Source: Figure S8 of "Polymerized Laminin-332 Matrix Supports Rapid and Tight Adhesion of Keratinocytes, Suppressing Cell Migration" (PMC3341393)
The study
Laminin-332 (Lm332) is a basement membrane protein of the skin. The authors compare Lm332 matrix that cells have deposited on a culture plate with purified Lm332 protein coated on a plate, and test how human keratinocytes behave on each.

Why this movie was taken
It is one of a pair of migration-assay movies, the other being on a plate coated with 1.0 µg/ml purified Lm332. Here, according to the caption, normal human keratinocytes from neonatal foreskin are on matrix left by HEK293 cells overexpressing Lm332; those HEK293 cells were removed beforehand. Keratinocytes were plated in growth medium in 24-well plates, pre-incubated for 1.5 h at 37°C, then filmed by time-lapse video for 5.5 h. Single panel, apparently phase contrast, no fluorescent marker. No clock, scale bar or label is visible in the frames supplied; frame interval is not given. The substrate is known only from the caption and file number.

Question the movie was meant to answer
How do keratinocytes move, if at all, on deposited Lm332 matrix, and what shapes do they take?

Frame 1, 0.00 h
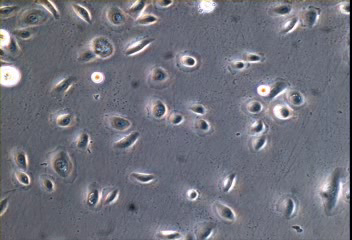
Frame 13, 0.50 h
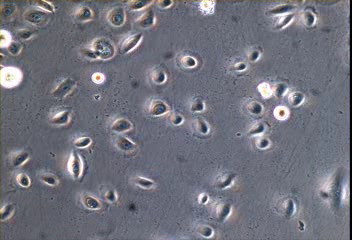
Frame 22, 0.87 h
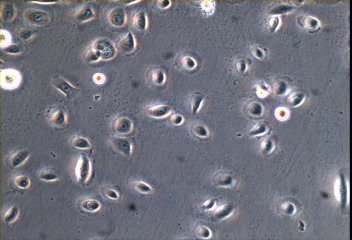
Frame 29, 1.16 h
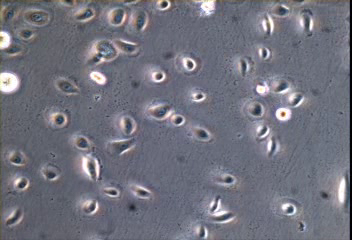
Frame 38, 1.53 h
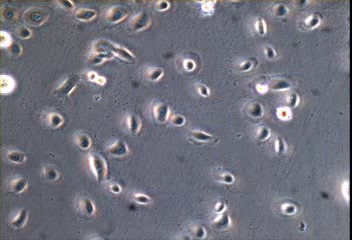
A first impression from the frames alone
Adhesion history before mitosis may set how division ends and how fast daughters respread. Seen in the frames: the right-hand cluster divider and the upper-left divider were already unspread refractile spheres at 0.00 h. The central and top dividers were flattened on the matrix before they rounded. The first pair had the difficult exits: one was lumpy and blebbing with daughters darkening more than an hour apart, and the other seemed to merge back into one body. The second pair both gave two cells. Time from waist to both lobes dark was about 0.8 h for the upper-left cell (waist by 1.28 h, dark by 2.11 h), 0.4 h for the central cell (3.64 to 4.05 h) and 0.3 h for the top cell (4.51 to 4.80 h); the right-hand cluster cell took well over an hour. Established knowledge: cells that round from a spread state often keep retraction fibres and residual adhesions that guide division and respreading. Inference: cells plated while already round lack that footprint on deposited Lm332, so both furrow completion and respreading suffer. An alternative is a simple time effect, such as recovery of surface integrins after detachment or self-deposited matrix. Only four cells, and history and clock time are confounded.

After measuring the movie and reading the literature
Round-plated keratinocytes divide badly? Too few cells
Of four dividing skin cells filmed on a laminin-332 matrix, the two already round at the start divided untidily and the two that had been spread divided cleanly, but four cells whose earlier history is unseen, with sisters that differ from each other, cannot show that prior attachment was the cause.

The test this idea needs, many divisions with each mother's history known from plating, cannot be run here. There are four divisions, and filming began 1.5 h after plating, so 'round at zero' is not 'never spread'.

The events are real. Two cells, upper left and right cluster, are refractile spheres in the first frame; two others are flat, round up late and divide. Both early ones end awkwardly (2 of 2) and neither late one does (0 of 2). The upper-left cell pinches at frame 29, its halves darken, then close together by frame 61 and stay one body for about three hours, most simply read as furrow regression, though nuclei cannot be counted. The cluster cell blebs; one half flattens soon, the other stays bright until about frame 50. 

Timing partly favours the reader. Upper-left lobes darken at 0.45 and 0.62 h after the waist (not 0.8), central at 0.21 and 0.37 h, top by 0.25 h: 3 of 4 daughters of round mothers are slower than all 4 of spread mothers. But with the mother as the unit, two against two cannot beat p = 1/6, and the upper-left pair finishes only about four real images after the central pair. Halo area, a rougher measure, ranks the central cell slowest of all.

Other sightings speak against the rule. The cluster sisters share one mother, yet one darkened in about 0.3 h and the other in about 1.5 h. A cell attached at the start rounded by frame 11 and never divided in five hours; a spread cell on purified laminin did likewise for nearly three. Both may be dying. One division under way at the first frame on purified laminin ended cleanly, against a pure early-time effect, but on another substrate, and with a halo that faded slowly.

Figure 6, the figure for this assay, plots migration speed and morphology, and the word search found nothing on division. The biology is well worked elsewhere: adhesion supports abscission, weakly held mitotic cells can fuse back, retraction fibres guide respreading. In the nearest test, fibroblasts plated while mitotic on fibronectin failed in under 2%. I found no keratinocyte test.

What is seen is one probable furrow regression and one lopsided respreading among four divisions, both known kinds. The cause is untested; chance and individual cell condition, or stress soon after plating, explain it at least as well as adhesion history.

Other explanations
1) Prior spreading sets the exit (reader): for, 2 of 2 awkward against 0 of 2, and 3 of 4 daughters slower; against, the sister difference, unknown history, the halo metric, and fibroblasts plated round in mitosis on fibronectin failing in under 2%. About 12%. 
2) Time since plating or detachment stress: for, the two awkward divisions are the two earliest; against, an equally early division on purified Lm332 (1 of 1) ended cleanly, on another substrate, and its halo took 1.03 h to fall below 25%, slower than the upper-left cell's 0.83 h. About 20%. Not separable from 1 in this film. 
3) Damage, slippage or death in cells long round: the upper-left cell was round at least 1.15 h before furrowing, longer than the two whole mitoses seen. No marker. It overlaps the best explanation. 
4) Optical overlap instead of regression in the upper-left cell: lobes converge and one smooth outline lasts about 3 h, so regression preferred, about 80%; no DNA or membrane label. 
5) Encoding artefact: duplicates blur timing by one real step (0.06 h), too little to create the differences.

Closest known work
Nearest, PMC4571092 (opened): dermal fibroblasts shaken off in mitosis and replated; under 2% fail on fibronectin, about 20% without adhesion, about 23% on soft gel, where presumptive daughters fuse after furrowing. Same: cells plated round in mitosis, late fusion. Differs: fibroblasts, controlled; plating round on a firm ligand did little harm. 
PMC6702736 (opened): shake-off fibroblasts on fibronectin mostly finish abscission in 2-3 h; detached ones can regress after re-adhesion. 
PMC5823655 (opened): abscission after suspension is delayed and tension-driven; binucleation is a minority outcome. 
PMC7614879 (opened): retraction fibres as a memory of interphase shape; sisters respread asymmetrically in 37% of Ras cells; the abstract says loss of adhesion in mitosis mimics the Ras phenotype. 
PMC10104879 (abstract only): mitotic cells bind new matrix but do not reinforce adhesion. 
Left as new: only the setting, keratinocytes on deposited Lm332, for which 3 keratinocyte or adhesion searches returned no such test; this is too thin to count as a finding.

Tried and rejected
Saturated-area curves as sole measure: neighbours and lasting halos contaminate the central box, and the top box rises again to about 0.5 of its metaphase value after its fall, so dark-centre onset was used beside it. The dark-centre script also returns background points between cells; these were ignored. It was not run on the right-cluster cell, whose times are by eye. Blob tracking in S7 for more divisions gave mostly migrating cells briefly round. The S8 cell near (190,80) looked mitotic at f90-100 but respread undivided, so brightness alone is not mitosis. Spheres at the left edge of S8 from f1 were not followed. Counting nuclei in the merged cell failed.

